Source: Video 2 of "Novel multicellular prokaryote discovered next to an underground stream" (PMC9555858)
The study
The authors isolated a bacterium, strain HS-3 (Jeongeupia sacculi, family Neisseriaceae), from a limestone cave wall just above an underground river, a site that is intermittently submerged. They grow it on solid medium and use light and electron microscopy to study how its colonies are organised and develop.

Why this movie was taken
It follows a colony over time as part of the description of colony development. It is a single-panel time-lapse in transmitted light, with no fluorescent marker visible; brown and orange tones are not a reporter colour. Colonies for time-lapse were grown on plates (R2A with 1.5% agar, or 3.0% gellan gum) and viewed directly in the dish with a x10 or x40 objective; which plate and objective were used here is not stated. One colony fills most of the field. The black side bars are not part of the image. Scale bar 100 µm. No clock is printed, and the frame interval, total duration and colony age at the start are not given for this movie.

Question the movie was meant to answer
What, if anything, changes in the colony's outline, surface texture and interior over time, and where?

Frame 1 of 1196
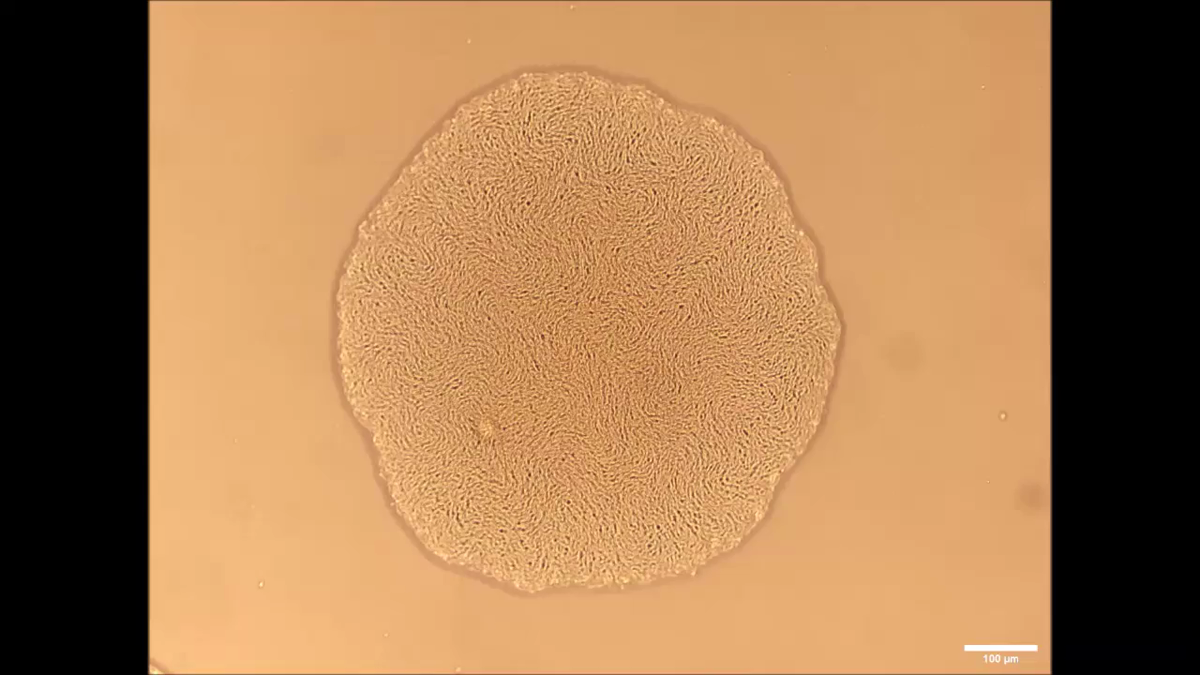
The colony is a population of bacteria held together on a solid surface, probably all descended from one or a few founder cells. Nutrients reach it from the gel beneath and oxygen from the air above, so each cell's growth depends on its position. As rod-shaped or filamentous cells elongate and divide while confined, they push on one another and tend to line up side by side. In other bacteria, such packing gives liquid-crystal-like order: patches of shared orientation, interrupted by defects where directions clash. The movie asks whether this order, the edge and the interior persist or change as the colony ages.

At the start the colony is about 0.7 mm across and already well ordered. Fine striations bend in swirls and arcs across its whole face, as expected if long cells or bundles of them lie locally parallel; single cells are not resolved. Their direction changes over tens of micrometres, with no single alignment for the whole colony. The margin is compact and gently lobed, without projecting tendrils or swarming cells, so expansion is probably by growth and pushing. The middle transmits slightly less light, perhaps because cells are stacked thicker there. One small pale spot interrupts the weave off-centre; it could be a packing defect, a local mound or a trapped particle.

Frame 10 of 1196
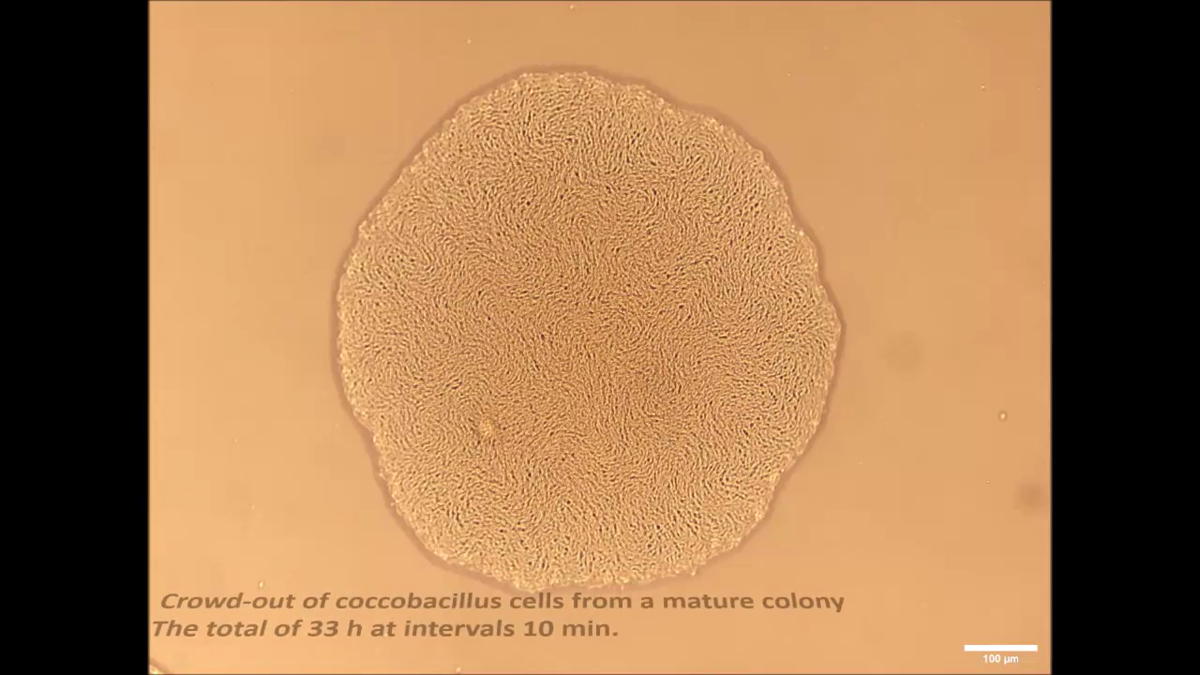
The colony did not visibly change: the margin, the swirling striations and the off-centre pale spot all stay in place, so the cells are neither flowing within the weave nor leaving at the edge. This stretch may cover very little real time. The caption now gives 33 h at 10-min intervals, about 200 time points spread over 1,196 frames, so each image is probably repeated or held, and stillness here cannot show that growth has stopped.

The caption calls the colony mature and names the coming event as crowding-out of coccobacilli, meaning short, rounded rods. Short cells would not readily make such long-range striations, so the ordered layer seen now is probably still built of longer cells or filaments. If so, coccobacilli would have to arise within it, perhaps by filaments dividing into shorter cells, and build up pressure before escaping. None of that is visible yet.

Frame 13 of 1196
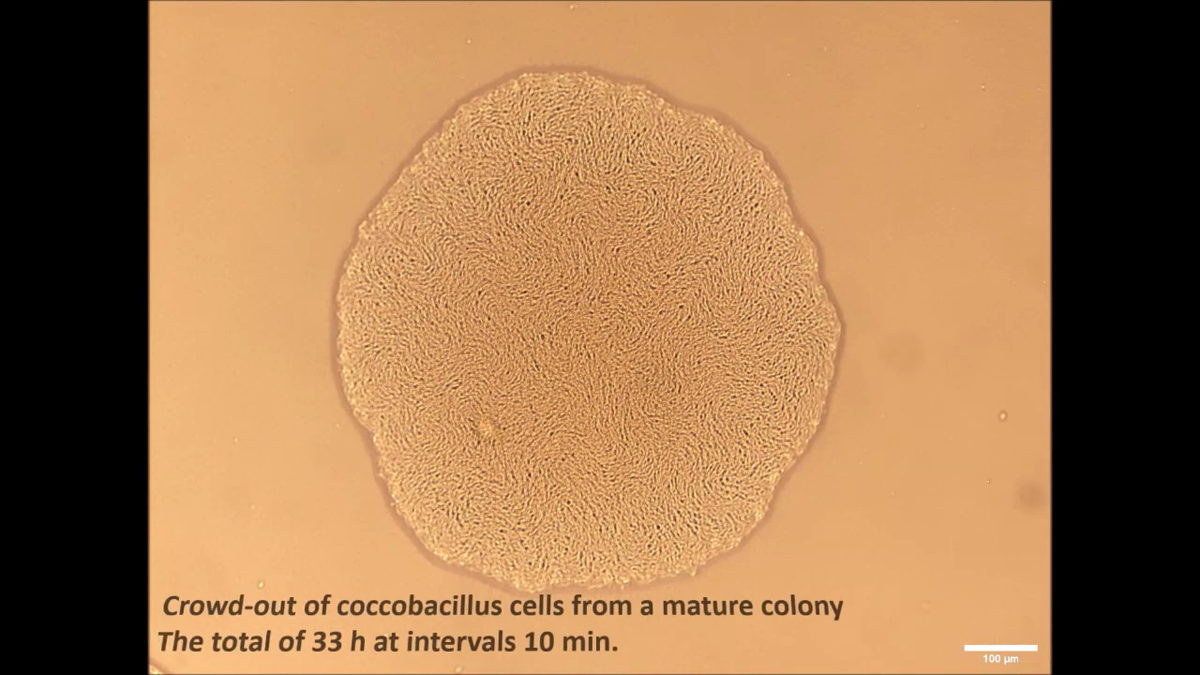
The colony holds its structure: the swirling bundles, the lobed margin and the off-centre pale spot all keep their places, and no cells appear outside the edge. Only the caption changes as it comes into view. At the stated 10-min interval, this stretch probably covers one time point or less, too little for growth or crowding-out to show, so the stillness cannot tell us whether the cells have stopped dividing. It does set a baseline: if the weave later loosens, swells or breaks at the margin, that change will have begun in an intact, ordered layer.

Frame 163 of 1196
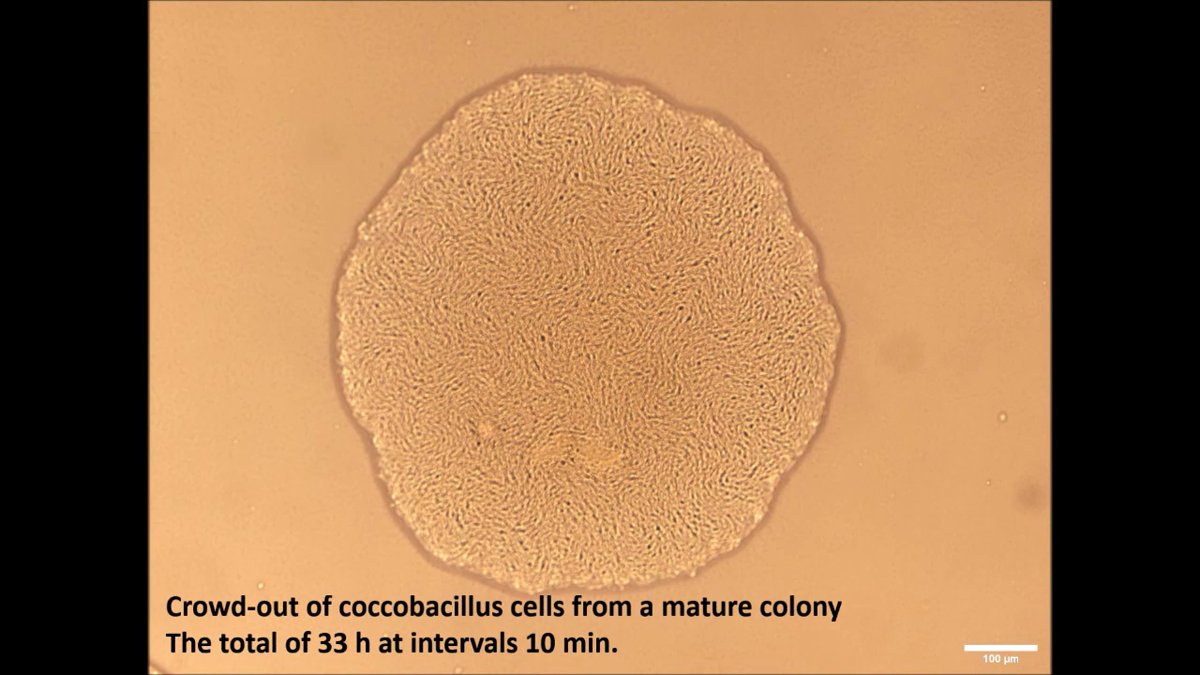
The colony is beginning to change from within while its edge holds still. In the outer half of the interior, not far from the old pale spot, the striped weave gives way to two smooth, pale patches. They are barely detectable at first, then spread gradually until each is roughly 50 µm across and they nearly touch, the one farther from the spot becoming the stronger. If time points are evenly spaced, this takes about 4 h, a pace that suits growth or cell conversion better than sudden rupture.

Loss of striation means cells there no longer lie in long parallel arrays, or are covered by something disordered. Coccobacilli accumulating beneath or within the layer would probably do this, though fluid or local lifting could look similar. The surrounding swirls keep their pattern and the margin has not advanced, so any new cell mass is apparently not widening the colony. The old spot hardly enlarges, so its link to these patches remains uncertain. No cells have escaped.

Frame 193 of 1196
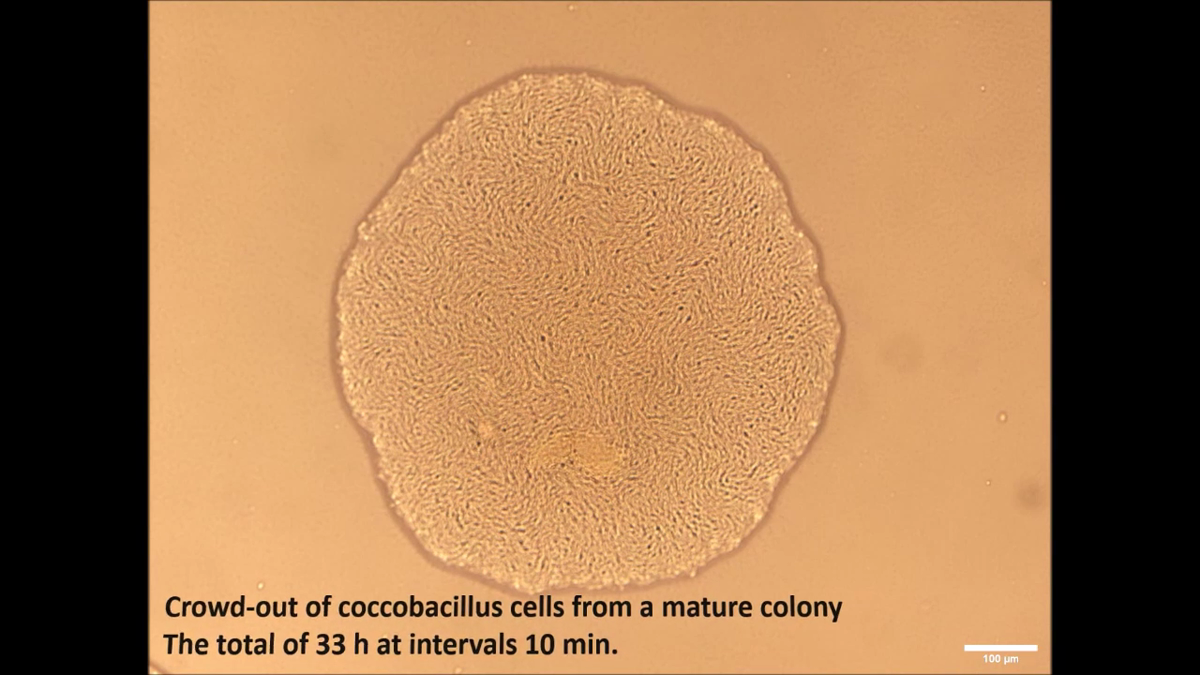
The two smooth patches are joining into one disordered domain, so whatever is parting or masking the aligned cells is spreading sideways within the colony. The patch farther from the old spot broadens most, toward its neighbour and the colony centre. Together they now form an arch about 130 µm long, with a dark-speckled notch of weave still between them on the edgeward side. With evenly spaced time points, this takes about 50 min. That is gradual, but quick enough that cell division alone may not explain it; coccobacilli already present could also be spreading between layers.

The bundles directly bordering the stronger patch are starting to move aside: on its centreward side they shift about 3 µm toward the colony centre, while weave 50 µm or more away does not move. The domain therefore seems to wedge the layer apart as it grows, at least there. A faint grain persists inside the arch, so some weave may also be covered or lifted out of focus. The old spot and margin are unchanged, and no cells have emerged, so crowding-out has not visibly begun.

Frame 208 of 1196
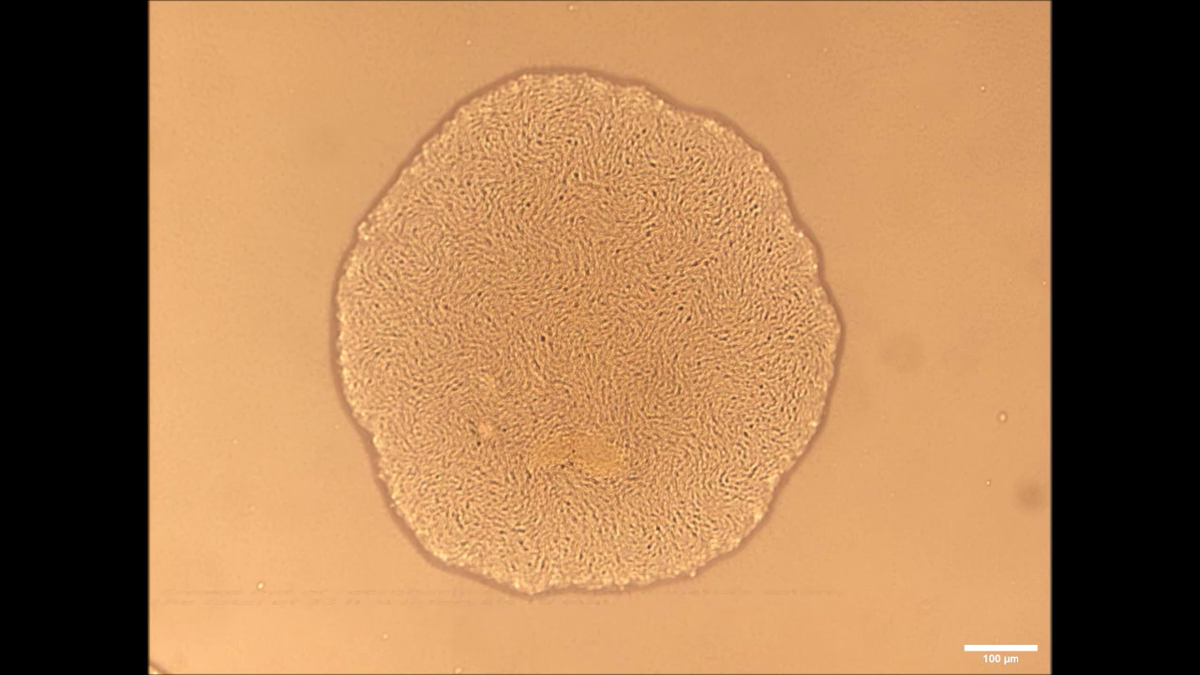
The disordered domain is consolidating rather than spreading much. The two lobes of the arch are now almost continuous, and the notch of striped weave on their edgeward side has shrunk to a few dark specks. The arch keeps nearly the same overall length, about 130 µm. With evenly spaced time points this takes roughly 25 min, only two or three time points, so the change is small.

Filling between the lobes before advancing outward would fit short cells packing into a shared pocket beneath or within the layer, with the surrounding bundles still resisting sideways spread. A fluid-filled or lifted pocket could merge the same way, and the cells inside are not resolved. The swirls just outside the arch keep their courses, so any pressure there has not visibly bent them. The old pale spot and the margin are unchanged, and no cells have come out onto the gel, so the contents of the domain remain confined.

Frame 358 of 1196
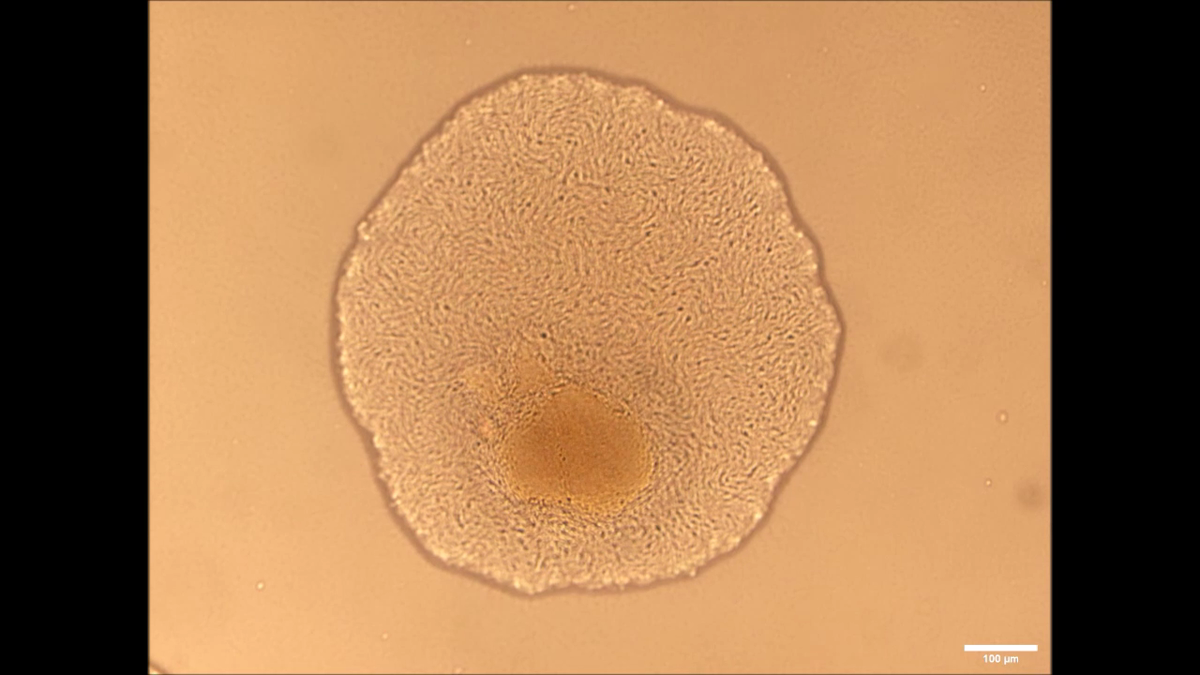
The disordered domain is now gaining mass and pushing its surroundings apart. It fills its edgeward notch and becomes a rounded body about 210 by 175 µm, spreading toward both the colony centre and the edge. If time points are evenly spaced, this takes about 4 h. Early on it mainly widens; then it darkens steadily until it passes less light than the weave. That fits cells piling up in depth, probably coccobacilli packed into a mound or pocket, and makes a clear fluid blister less likely, though a domed surface could also deflect light. Its area grows roughly fourfold to fivefold, a rate that division could plausibly sustain without requiring much inflow.

The bundles beside it are carried outward rather than overrun: those that ringed the young domain stay outside its boundary, and the area they enclose nearly doubles. They curve along that boundary and crowd together. The weave is thus being parted more than converted. Smaller smooth patches also strengthen near the old pale spot and centreward of the main domain, so the change can begin at several sites. The colony margin still holds and no cells have escaped onto the gel, so the new mass is being accommodated inside, by compressing the weave and probably partly upward.

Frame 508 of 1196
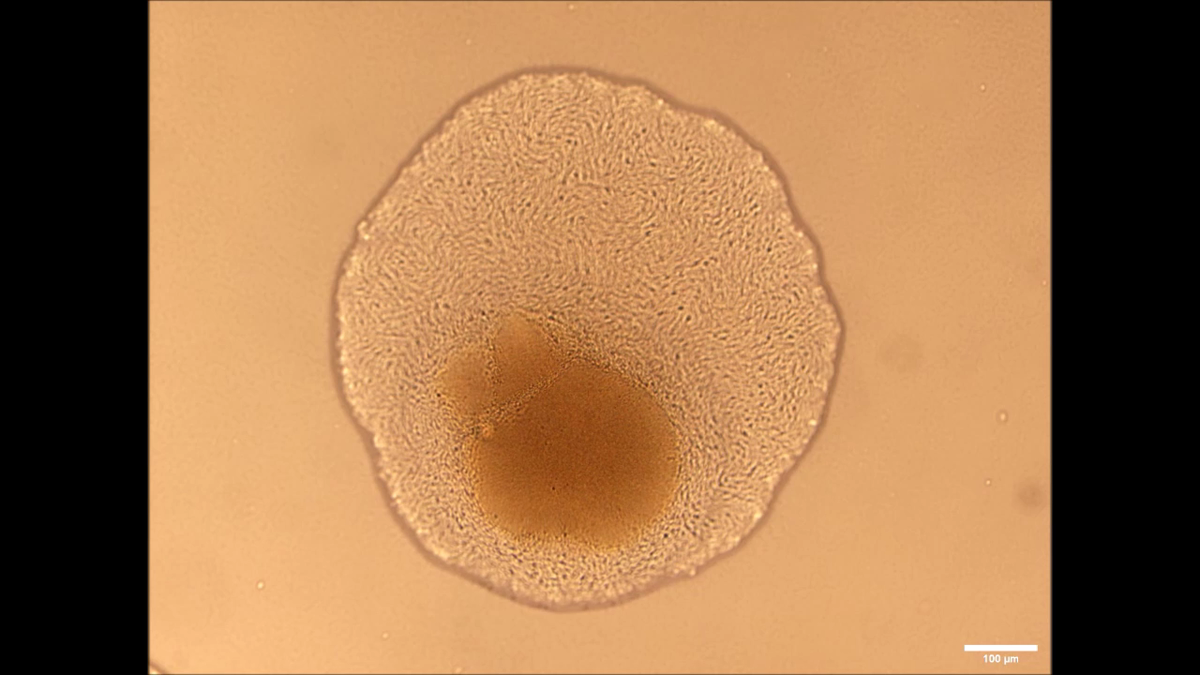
The growing mass is now strong enough to push out the colony edge. Its main body roughly doubles in area, to about 280 by 260 µm, and keeps darkening, consistent with coccobacilli, still unresolved, multiplying and stacking. This takes about 4 h if time points are evenly spaced, so lateral spread has slowed relative to the previous interval. The nearest margin, which had held, begins to yield partway through: it bulges about 25-30 µm, and its scalloped rim becomes smoother. The opposite margin stays put, which points to local pressure rather than general colony growth.

The strip of weave between mass and margin narrows from about 110 to 85 µm, so the bundles there are probably being both compressed and carried outward. The two smaller domains also enlarge and darken, while a thin, nearly straight seam of textured weave still separates them from the main body. Aligned cells squeezed between expanding masses could form such a partition. No cells have visibly escaped onto the gel.

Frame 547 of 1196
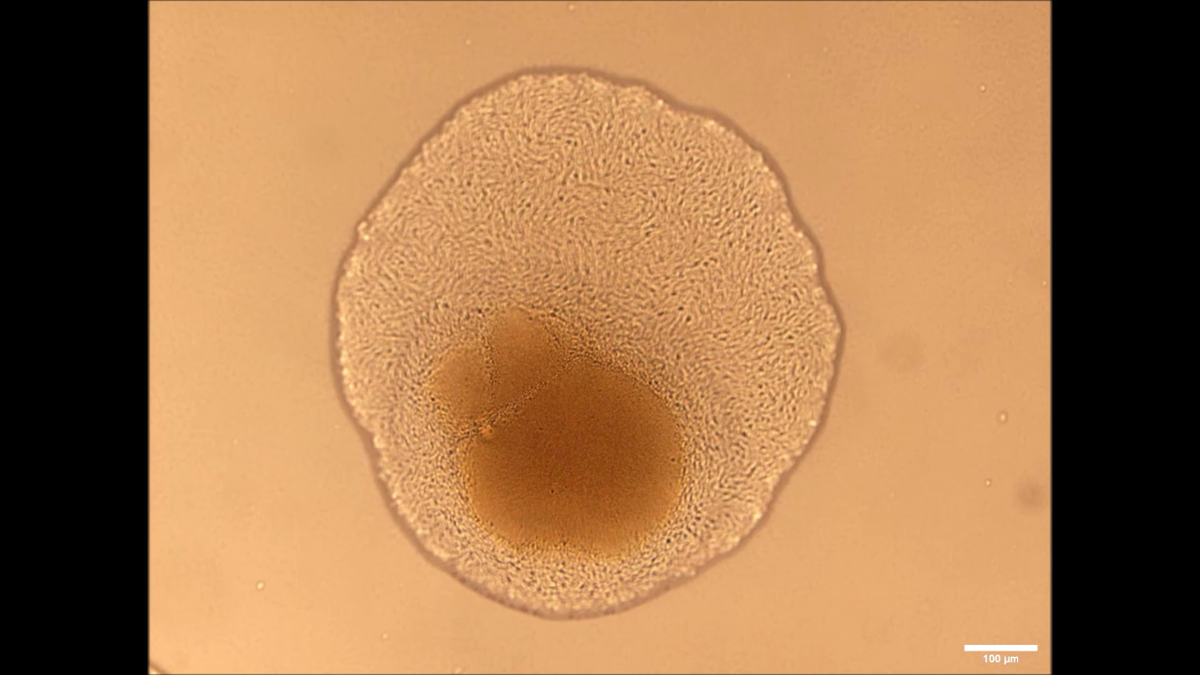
The mass is now shoving the strip of aligned cells outward rather than thinning it. In about 65 min, if time points are evenly spaced, the nearest margin advances steadily by roughly 12 µm and the mass's edgeward front moves about as far, so the weave between them stays near 85 µm wide. Those bundles probably have little slack left and now pass the load to the rim, which slides or stretches over the gel. The opposite margin remains fixed, so the driving force is still local.

The main body gains only about a tenth in area, to roughly 300 by 270 µm, and darkens slightly, consistent with unresolved coccobacilli continuing to multiply and stack. The two smaller domains push slightly outward, yet the seam and the old pale spot at its end barely move. Opposing pressures may balance there, or the seam may be anchored to the gel, leaving the near margin as the easier way out. It has not visibly ruptured.

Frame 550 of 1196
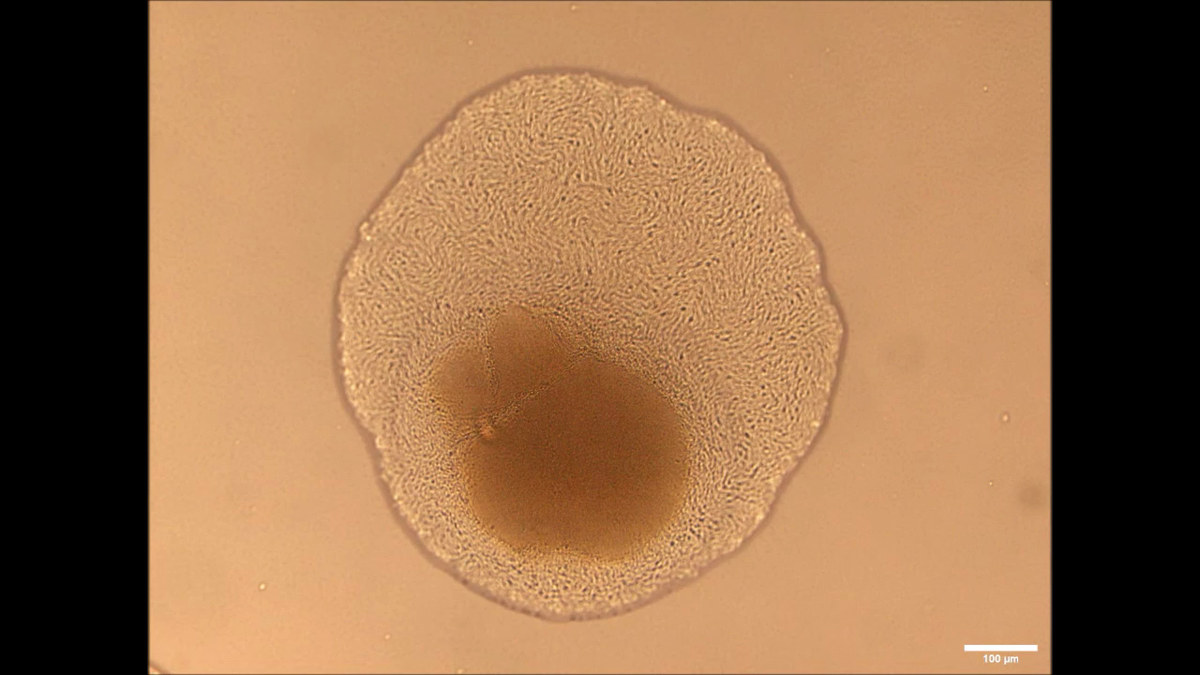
The colony probably just continues its slow outward push, with no rupture or new phase. After allowing for a small shift of the whole view, the mass's edgeward front and the nearest margin have each moved by at most a few micrometres, about what the earlier pace predicts for one 10-min time point. The strip of aligned bundles between them still looks intact, so it is still carrying the load to the rim, and no cells have come out onto the gel.

The mass looks abruptly darker and the weave crisper, but the bare gel dims in the same step, so a change in lighting and focus explains at least part of this; it should not be read as a burst of cell accumulation. The old pale spot looks slightly more elongated, probably for the same reason. The seam still separates the smaller domains from the main body, so the aligned cells there have not given way.

